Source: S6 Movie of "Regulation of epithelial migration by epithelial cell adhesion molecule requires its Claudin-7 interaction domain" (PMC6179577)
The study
The authors change the level of the surface glycoprotein EpCAM in MDCK dog kidney epithelial cells, by shRNA depletion, overexpression, or re-expression of normal or mutated EpCAM-YFP, and test effects on signalling, myosin and sheet migration.

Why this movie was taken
It belongs to the rescue experiments. The EpCAM-depleted line Esh2 was made to express EpCAM-YFP carrying point mutations: EEY (R80E/R81E, extracellular domain, designed to block cis-dimerization and matriptase cleavage) or EIY (A278I/G282I, transmembrane domain, designed to block Claudin-7 binding). Cells were plated confluent in a culture insert; after 24 h the walls were removed, leaving a cell-free gap of nominally 500 µm between two sheets. Phase contrast, 10x objective, no fluorescence shown; one image every 10 min, starting about 30 min after wall removal. No labels, clock or scale bar are visible in the supplied first and last frames. The caption names both lines; which line each sheet is, or whether both are shown, is unsure.

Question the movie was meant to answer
How do the sheets behave at the gap over time, and does this depend on which EpCAM mutant the cells express?

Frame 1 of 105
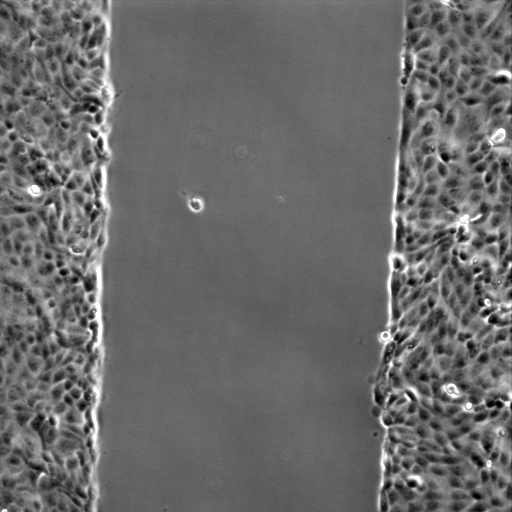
Two confluent MDCK sheets face a cell-free strip and have just lost the wall that confined them. In such epithelia, cadherin junctions tie neighbours together and actomyosin puts the sheet under tension. A free edge normally prompts border cells to extend Rac/Arp2/3-driven lamellipodia, grip the substrate through integrins and pull on followers, which also crawl with cryptic lamellipodia beneath their neighbours. EpCAM is thought to influence this balance by modulating signalling and myosin contractility. The rescue asks whether that role needs the extracellular residues changed in EEY (cis-dimerization, matriptase cleavage) or the transmembrane residues changed in EIY (Claudin-7 binding). Phase contrast cannot show the EpCAM-YFP or identify the line in each sheet.

About 30 minutes after release, the sheets have barely begun to respond. Their margins still keep the nearly straight outline of the insert, and a bright phase halo suggests that border cells remain thick and steep-edged, without broad, flat lamellipodia. Behind them, cells are tightly packed, some elongated, with a few rounded, refractile cells that could be mitotic, dying or loosely attached. One rounded cell sits alone in the gap, probably a detached straggler. No leader-cell fingers are evident, so this is the baseline for later advance.

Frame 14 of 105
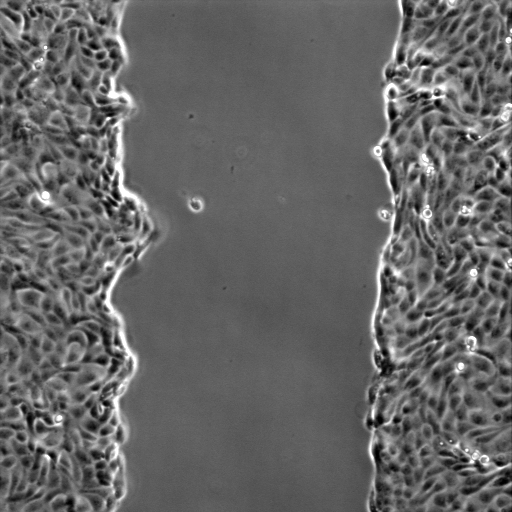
Over about 130 minutes, the sheets have moved from release into uneven collective migration. In the left sheet, a bulge appears within the first hour and grows into a multicellular finger, its tip advancing nearly a fifth of the starting gap width. A faint, thin fan ahead of the tip suggests a lamellipodium, probably built by Arp2/3-driven actin and gripping through integrins. Cells behind stay joined and many lie along its direction, consistent with pull passing through cadherin junctions. Smaller bulges form elsewhere along that edge.

The right sheet advances little and locally stalls. Its margin becomes concave between outward points, with border cells stretched along it. This fits a tensile actomyosin cable, as known at other epithelial edges, but myosin is not visible. Cells behind shift and elongate, so the sheet is motile but poorly directed outward. The difference cannot be assigned to EEY or EIY here. The isolated cell remains round and stationary, probably dead or poorly adherent.

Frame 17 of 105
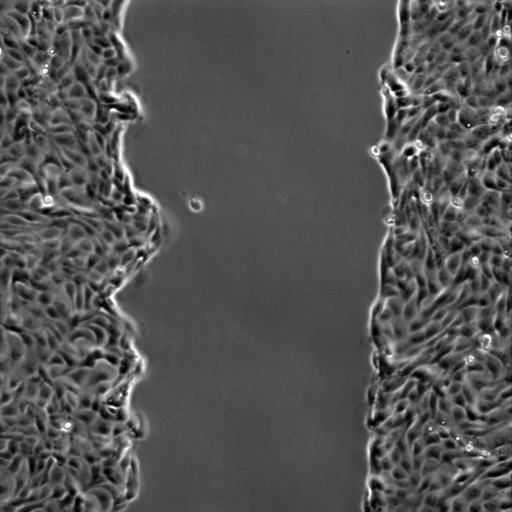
The left sheet now advances on a broader front. The main finger gains only a little more ground and its tip becomes blunter, while border cells in its smaller bulges and along the lower margin move out by a similar or slightly greater amount, roughly 15-20 µm in 30 minutes if the gap began near 500 µm. Refractile cells riding on the sheet also shift gapward, so followers move with the border. The cleft below the finger barely moves, perhaps held by tension or lacking effective protrusions.

The right sheet is still moving, but mostly not into the gap. Its border gains a few micrometres at most and stays concave, while several refractile cells behind it travel 20-30 µm roughly parallel to the edge and others deeper in move away from the gap. This suggests swirling flow: crawling persists, but polarity is poorly aligned with the free edge. An edge cable could contribute, though myosin is unseen. Rounded bodies on that border probably include dying cells.

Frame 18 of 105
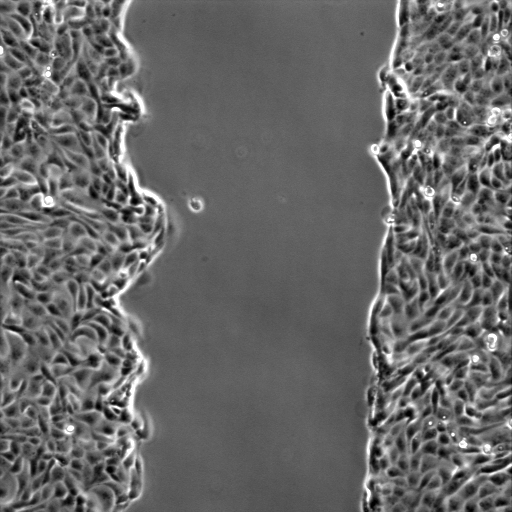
The left sheet keeps advancing while the right border holds still. The main finger gains roughly 7-8 µm in 10 minutes, with its thin fan still ahead of the tip, consistent with continued lamellipodial traction. The cleft below it, nearly stationary before, now moves out about as far. Whatever held it back was therefore not a lasting block: its border cells may have begun protruding, or the advancing shoulders may be pulling them forward through cell junctions. Some refractile bodies farther back also drift a few micrometres gapward.

The right border's concave segments and attached rounded bodies scarcely shift, although cells behind it keep flowing: some refractile cells near its upper end move gapward, others farther down move away, and several slide along the sheet. This supports poorly aligned crawling rather than a lack of motility. One thick, dark, halo-rimmed cell near this border is no longer distinct, perhaps because it flattened or was covered; its fate is unclear.

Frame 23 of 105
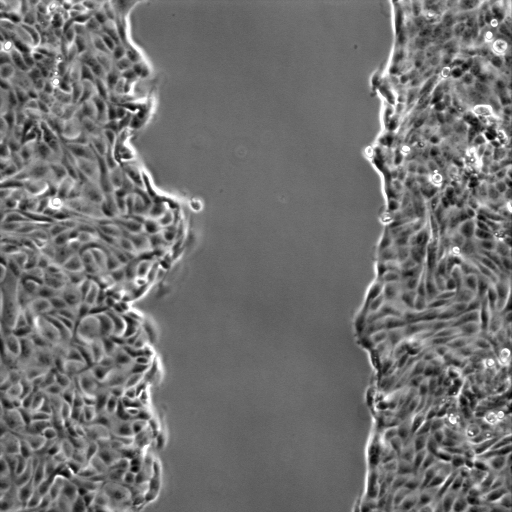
The right sheet has begun directed advance at one place, which qualifies the earlier picture of a sheet poorly oriented toward the gap. A blunt bulge emerges from its lower-middle border, gaining about 20-25 µm in 50 minutes, mostly early on. Cells behind it, previously oblique, realign as long rows pointing gapward, consistent with followers polarizing along junction-transmitted tension, though their inward flow could also have pushed the border out. The concave upper border creeps out only about 10 µm, and the margin just below the bulge stalls. Deeper in the upper sheet, dark, refractile clumps accumulate, probably where converging flows crowd cells into piling up or extrusion.

The left sheet advances steadily, about 30 µm along much of its front, the former cleft included, so traction now seems widely shared. Its finger has reached the isolated round cell, which has not moved; the sheet came to it. The difference between sheets persists, but cannot be assigned to EEY or EIY.

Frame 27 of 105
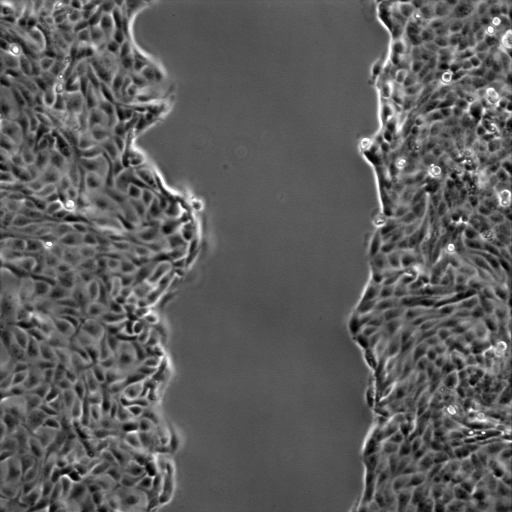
The left sheet is moving as a coherent body rather than as a finger pulling away. Over 40 minutes the main front gains roughly 25 µm, and a refractile body riding on the sheet about 200 µm behind it travels nearly as far, so deep followers keep pace, probably through junctional pull plus their own crawling. The cleft below the finger advances even more, perhaps 40 µm, blunting the finger. The smaller bulge above sharpens into a second point, while the margin above that hardly moves. A faint thin fan persists ahead of the arched border cells. The isolated round cell stays put while the front draws level with it and passes just beside it, consistent with a dead or non-crawling cell.

The right sheet also advances, but more slowly: its bulge and much of the upper concave border gain about 10-15 µm, and a new outward lobe appears at the upper end. Just below the bulge, border cells stretched along the edge remain stalled, possibly under cable tension, though cells behind them slant toward the bulge. The free edge is thus recruiting this sheet piecemeal.

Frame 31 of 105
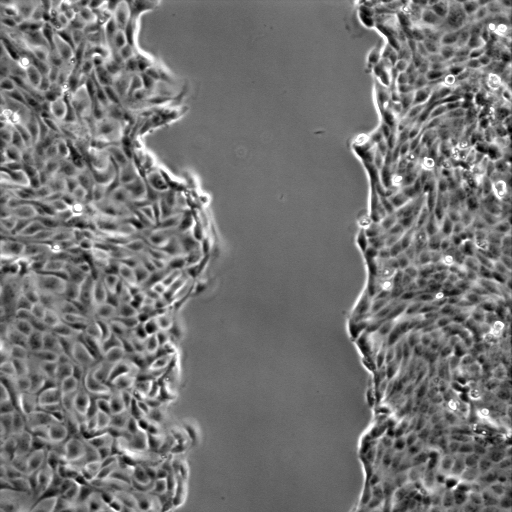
The right sheet has shifted its advance from the first bulge to its upper half. There the border gains about 15-25 µm over 40 minutes around two attached rounded cells, and its upper lobe gains the most, about 35 µm, while the old bulge tip and the margin below it nearly stall. Followers behind the active stretch lie obliquely toward the gap, and one refractile body moves gapward and along the sheet. Protrusion and pull are probably recruited locally and transiently, and the long gapward rows behind the bulge are loosening into arcs.

The left finger gains about 15-20 µm behind its thin fan, with refractile bodies deep in the sheet moving slightly less, so coupling persists. The upper point sharpens because its tip advances while the notch below lags, and lower border cells spread a new flat lobe. The formerly stationary round cell now moves nearly 20 µm, outward and up the border, probably carried after sticking to border cells. Neither sheet can be assigned to EEY or EIY.

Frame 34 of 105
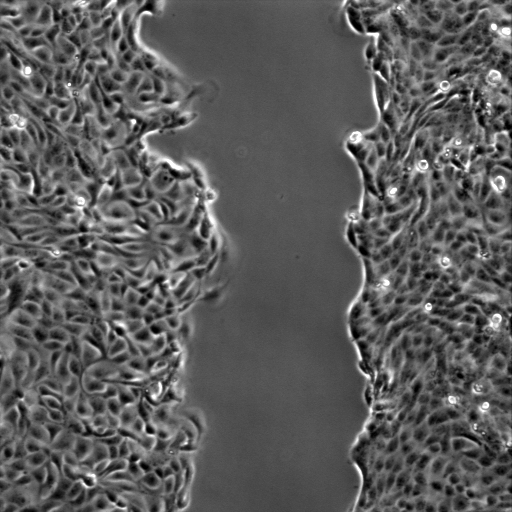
The right sheet now keeps pace with the left finger along part of its border, but not as a whole. In its upper half, the top lobe and the stretch around two attached rounded cells gain roughly 10-25 µm in 30 minutes, fairly steadily, and a lower lobe also pushes out. Between them, concave segments and the old bulge tip barely move, so protrusion still seems patchy, and averaged along the border the right sheet gains only about half as much as the left. Several refractile bodies behind the border drift obliquely gapward, so follower flow is becoming better aligned with the edge.

The left finger gains only 10-15 µm, carrying its attached round cell. Its upper neighbour extends further, with a broad thin fan, probably a lamellipodium, while the notch and the margin above hardly move. A spindle-shaped cell on the finger's lower flank reaches out 25-30 µm behind another fan, a possible new leader. Behind the front, elongated cells converge more clearly on one point, perhaps through local contraction or an unseen cell loss. Neither sheet can be assigned to EEY or EIY.

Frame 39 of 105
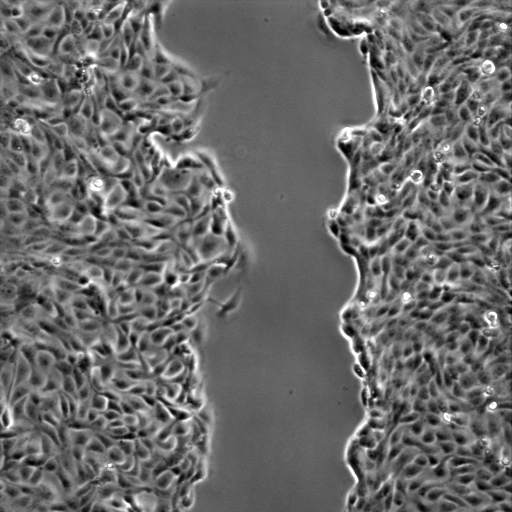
Border cells in the left sheet now differ in how well they keep their neighbours with them. The spindle-shaped cell suggested as a new leader has pulled ahead of the finger's lower flank, its body joined to the sheet only by a thin strand while a process extends along the front. Its traction has probably outrun its junctional hold, so it is partly detaching rather than leading followers. The main front gains about 30-40 µm in 50 minutes, and the lagging uppermost margin now advances some 25 µm. The convergence point behind the finger travels gapward with the tissue. Farther back, cells radiate from a granular clump, possibly around a dying or extruding cell.

The right sheet's top lobe gains roughly 45 µm and flattens, while the concave stretch below moves only about 10 µm. The lower rounded cell rides outward some 35 µm, and several refractile bodies deeper in move 20-40 µm gapward, so follower flow is now better aligned with the gap.

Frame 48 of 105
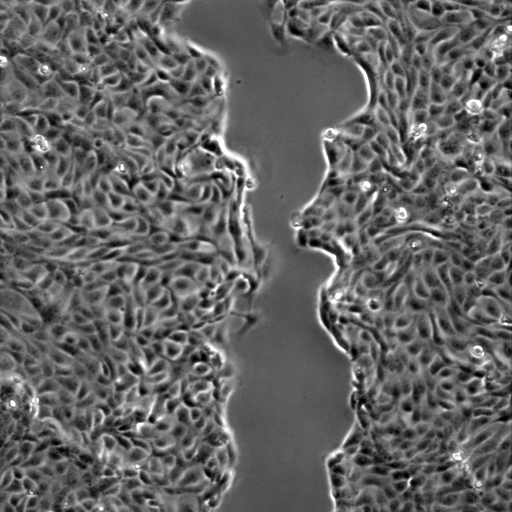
The two sheets have nearly met: the narrowest gap at least halves in 90 minutes, and they have not touched. The right sheet now makes the largest gains at its border, about 80 µm at its top lobe, where one thin-edged cell leads, and about 60 µm at the point around its lower rounded cell. Averaged along the border it now advances about four fifths as far as the left sheet, whose finger gains about 40 µm. Two bodies close behind the right border also travel about 55-65 µm, mainly gapward, so followers supply this advance.

Followers there do not all flow the same way. Two refractile bodies, one on either side of a new arched ridge, move toward each other as they drift gapward, and cells align along the ridge. Converging streams are probably compressing and buckling the layer. The concave stretch above still barely moves, consistent with a restraining edge cable, though myosin is unseen.

In the left sheet, the upper notch closes within about 40 minutes as its flanks meet, probably re-forming cadherin contacts. The spindle-shaped cell keeps pace on its strand, so I overstated its detachment: it remains tethered. Neither sheet can be assigned to EEY or EIY.

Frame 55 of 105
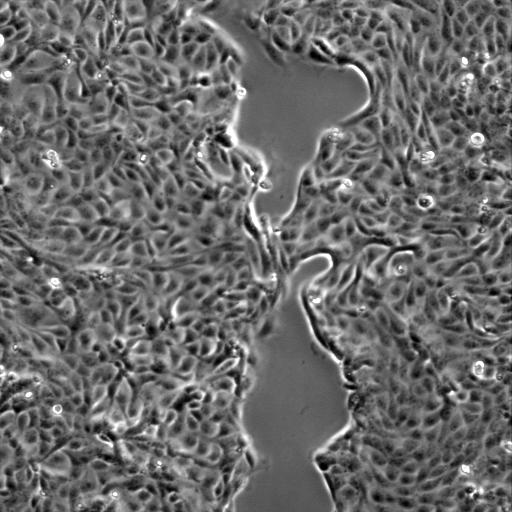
The sheets have met, turning two free edges into a junction-forming seam. Within roughly 30-50 minutes, thin protrusions from the right sheet's point reach the left finger's lower flank, and cell bodies then pack in, bridging the gap and splitting it into two openings. Cells at the seam lie elongated along it, so they are probably compressed between the incoming sheets while new cadherin contacts form. Contact has not yet stopped the right sheet, whose rounded marker cell keeps riding gapward at about 5 µm per 10 minutes. The spindle-shaped cell now lies close against the left sheet, which has caught up with it.

Away from the seam, the uppermost gap about halves, mainly because the left border spreads forward. The right sheet's upper concave bay still holds, and a hooked concave edge now tightens below the bridge, consistent with edge tension. Deeper in, the arched ridge fades within about 30 minutes and shorter, sharper creases replace it. The body above it reverses and moves about 40 µm away from the gap while the one below still drifts gapward, so shear between opposing streams fits better than the simple convergence I proposed.

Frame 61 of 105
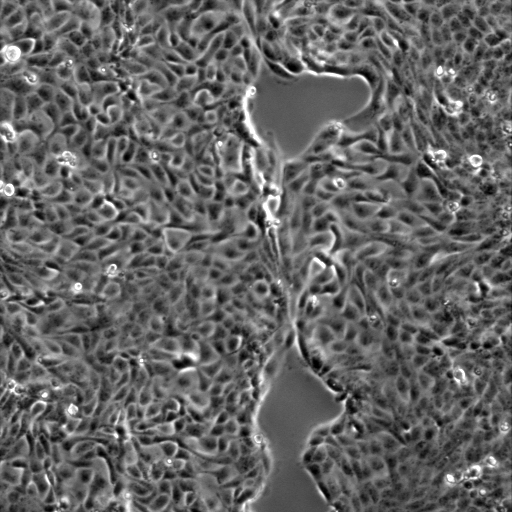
The sheets are now zipping together from their first contact, probably as border protrusions interlock and new cadherin junctions spread to neighbouring cells. The seam extends both ways within 60 minutes: upward, it leaves a small slit beside the trapped rounded cells, while downward, the left border spreads across the mouth of the hooked bay, sealing it before it shrinks to a remnant. The sheets also join at the top, enclosing the upper opening, and the lower neck narrows by over a third.

The left sheet still drifts gapward by about 20-45 µm, but the right sheet's flow is split. Bodies near its seam move little, bodies above and below the middle travel about 20-40 µm gapward, and a deep band level with the upper seam moves about 45 µm away from it. Contact may slow the cells beside it, and something deeper or beyond the field probably pulls on that band. Behind the seam, left-sheet cells lose their long alignment and become a compact cobblestone, consistent with crowding against a resisting partner. The right sheet's deeper creases disperse.

The upper bay narrows mainly from its roof while its curved apex holds. I earlier called an edge cable restraining, but tension there should pull the apex gapward, so weak protrusion or rearward pull fits better; the outward flow behind favours the pull.

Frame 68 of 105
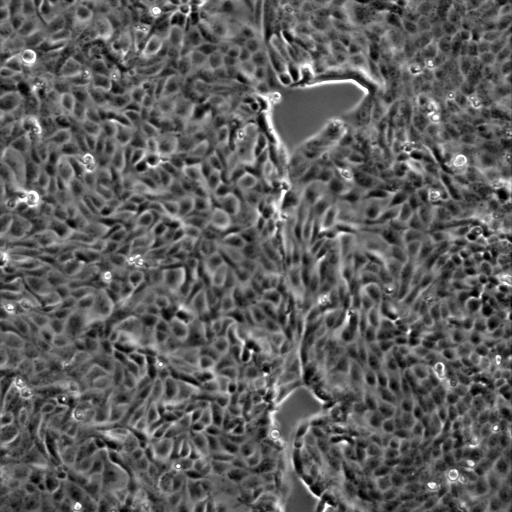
The joined sheets are now pressing against each other as their last openings close. Most refractile bodies in the left sheet ride gapward by one to two cell widths in 70 minutes, and the seam shifts toward the right sheet by nearly a cell width. Most deeper right-sheet bodies also travel gapward by about one to two cell widths, including one in the band that had been flowing away, so that rearward pull was transient. Two bodies beside the seam are displaced backward or along it. Cells there turn from pointing into the gap to lying parallel to the seam, consistent with compression between opposing flows.

The lower opening closes fastest: zipping advances from above, both borders converge, and a thin sheet, probably lamellipodial, spans the neck, leaving a pocket and a remnant. The upper opening loses nearly half its area, mainly as its left border advances. Its roof straightens into a steep edge with a fixed, angular corner, suggesting tension, whereas its floor is flatter and probably crawls. Neither sheet can be assigned to EEY or EIY.

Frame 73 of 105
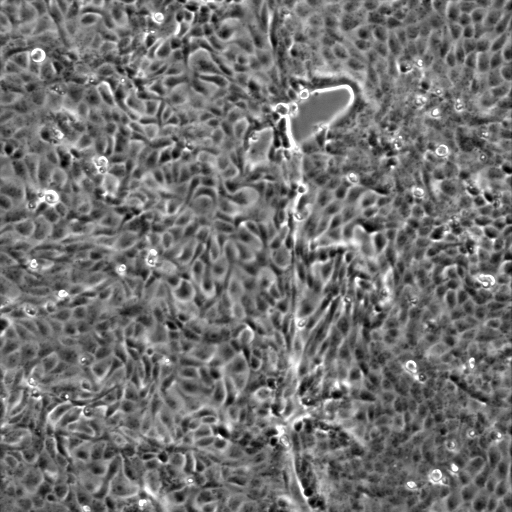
The sheets are finishing closure by two routes. The lower opening disappears within about 50 minutes: its remnant fills first, then cells converge across the pocket, where new cadherin contacts are probably forming. A bright, steep right-sheet margin still runs beside flatter cells there, so contact has not yet made one uniform epithelium.

The upper opening loses roughly half its area, steadily. Its left border pushes in and its far end draws inward while rounding, so the corner I called fixed has yielded. Smooth contraction without obvious thin fans fits an actomyosin purse string assisted by tissue push, though myosin is unseen. Rounded bodies gather at its rim, probably shed or dying cells.

Refractile bodies deep in both sheets still drift toward the seam by one to two cell widths, so contact has not stopped migration. The upper seam shifts toward the right sheet and one body beside it is carried back, while the lower seam shifts little. The force balance is therefore local, and cannot be assigned to EEY or EIY.

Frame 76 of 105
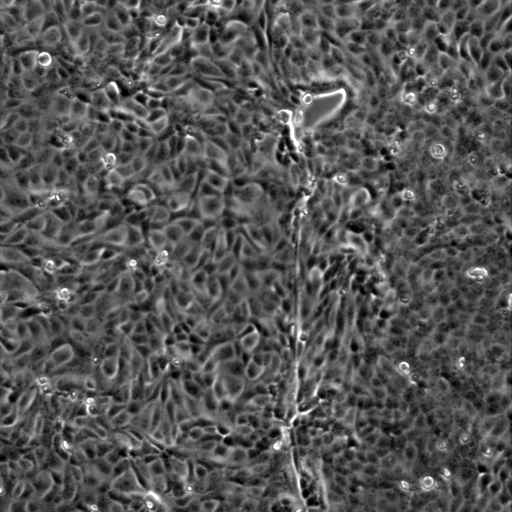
The sheets keep pushing together as the last gap closes, mostly from one side. The upper opening loses over half its area in 30 minutes: cells fill its lower corner and advance along its floor, where the edge looks softer and flatter, while its steep roof moves much less. The far end retracts and tapers to a point rather than rounding further, so the purse string I favoured earlier is less likely than uneven crawling and zipping, though cable tension may still act along the roof.

Refractile bodies in both sheets drift seamward by about half to one cell width, so contact still has not halted followers. The upper seam yields slightly toward the right sheet; the middle becomes a thinner, straighter line, consistent with borders matching in height as junctions mature. Beside it, the right sheet's transverse ridge shrinks and cells gather into a dark, compact clump, probably crowded by continuing inflow against a nearly fixed boundary.

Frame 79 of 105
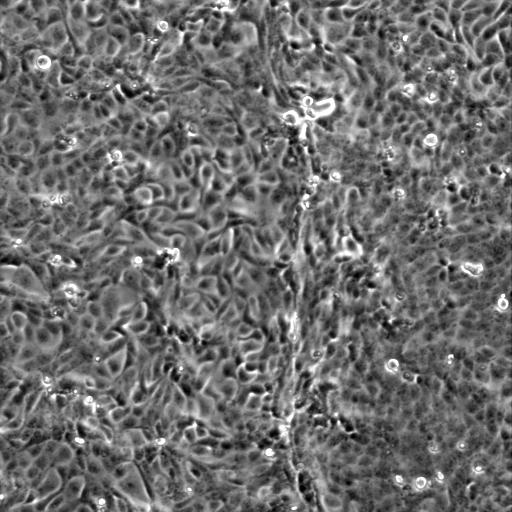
The joined sheets are nearly finished sealing, and closure now comes from all round the last opening. In 30 minutes its upper remnant shrinks to a small bright sliver beside the trapped rounded bodies. The flatter floor still moves most, but the roof descends and the far end retracts and blunts, so the one-sided crawling and zipping I favoured is now at most part of it. Edge contraction may help, though myosin is unseen.

The seam's upper-middle stretch changes from a crisp line to a broader, less distinct band, consistent with border cells levelling and interdigitating. The right sheet's rows beside it shorten and its dark clump loosens, so crowding there is probably being relieved by rearrangement.

Many bodies in both sheets still drift seamward by about half a cell width, although upper right ones move mainly along the seam. The lower seam now yields slightly toward the left sheet, carrying a nearby refractile body back, so local force balance is still shifting.

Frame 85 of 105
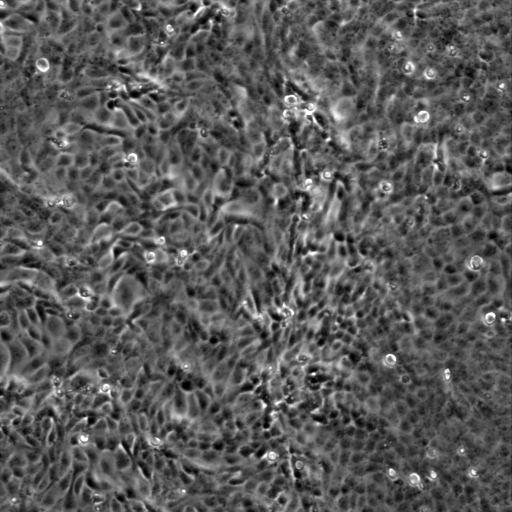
The sheets finish sealing and begin to merge into one epithelium. The last sliver of gap disappears within about 20-30 minutes, leaving rounded, probably dead bodies above it and dark creases radiating from the closure point. The seam's remaining bright line then breaks up, the upper-middle stretch before the lower one, where only a short strand remains. Compact cells now cross much of the former boundary, supporting height matching and intermixing through new cadherin contacts; slight defocus may exaggerate the fading.

Sealing has not stopped movement. Many left-sheet bodies still drift seamward by about a cell width, whereas upper right-sheet bodies slide one to two cell widths along the seam, and lower ones move little. The tissue seems to turn blocked inward flow into shear and packing: dark, crowded clumps persist beside the lower seam. Smooth bright patches bordered by dark creases also appear in both sheets. These may be compressive buckles or early fluid-filled domes, which MDCK layers form by pumping ions and water beneath themselves.

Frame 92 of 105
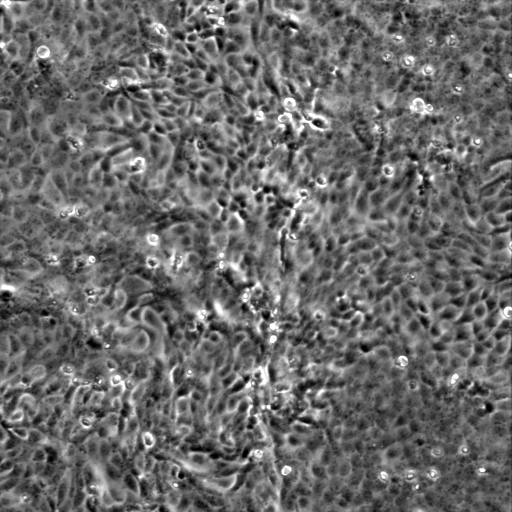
The joined sheets have not settled into one epithelium: sealing has passed into buckling and reversed flow. The seam sharpens again within about 40 minutes, as a dark crease with a bright rim in its upper-middle stretch and a long line lower down, so the merging I described was premature or partly a focus effect.

Much of the seam yields toward the left sheet by about a cell width. Left-sheet bodies farther back still drift seamward while those nearer the seam nearly stall, suggesting compression between. There a diagonal crease appears, then a granular clump ringed by refractile bodies, probably cells piling up, dying or being extruded.

Deeper right-sheet cells instead move away from the seam, by one to over two cell widths, perhaps through relaxation or pull from beyond the field. Two smooth patches in the left sheet flatten or shrink, so these swellings are transient, whether buckles or draining domes.

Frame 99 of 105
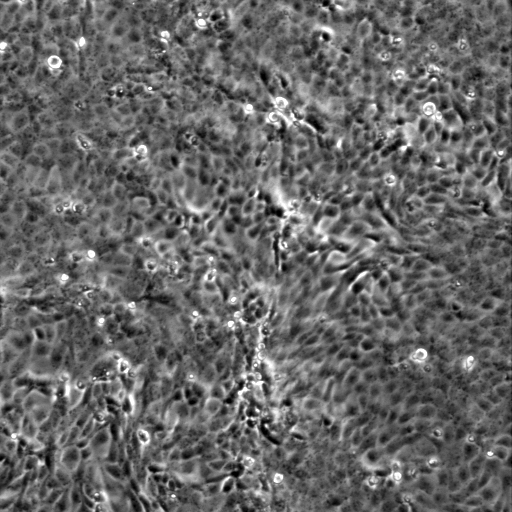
The right sheet is now winning the push at the seam. Over 70 minutes most of the seam yields about half to one cell width toward the left sheet, and refractile bodies just behind it there, nearly stalled before, are carried back. Some upper left bodies farther away still drift seamward, so compression between persists.

The right sheet is also being pulled apart: cells beside the mid-seam elongate and fan out from it while deeper bodies move away by a cell width or more. This suggests tension transmitted through junctions, with traction divided between the seam and the tissue behind. Lower right bodies split similarly.

In the left sheet, the diagonal crease and its bright swellings flatten within about 30 minutes, supporting transient buckling, while a smooth, bright-rimmed swelling appears farther up. The clump rounds into a compact cluster of dark cells, with refractile bodies beside it; extrusion remains unproven. The lowest seam line fades, perhaps partly through focus.

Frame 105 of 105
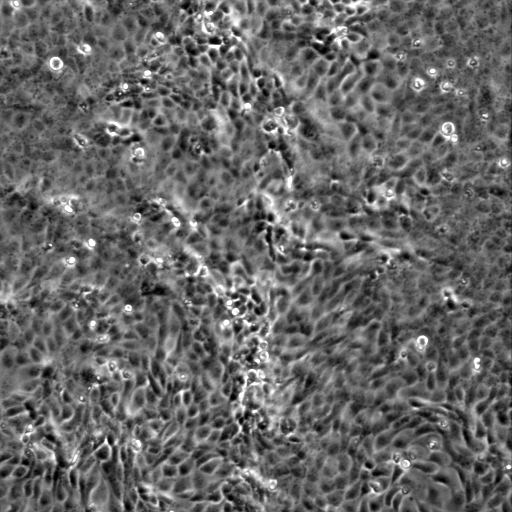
The joined epithelium stays mobile to the end, with a visible seam that keeps yielding toward the left sheet, by about half a cell width at mid-seam over 60 minutes. Several lower left bodies also drift back, and a diagonal crease lined with refractile bodies forms above the clump, consistent with local compression and buckling. The bright-rimmed swelling nearby flattens within about 30 minutes, again a transient.

The right sheet's flow is not simply outward. Upper bodies travel up to two cell widths away from the seam and downward while several lower ones move up about one, squeezing the transverse band between them, where cells remain elongated and a crease sharpens. Shear and lateral crowding thus accompany the stretching I emphasized before. Larger, clearly outlined cells above suggest spreading, though focus contributes; lower right cells curve into arcs.

Contact has sealed the gap without stopping migration, but phase contrast cannot assign either behaviour to EEY or EIY.

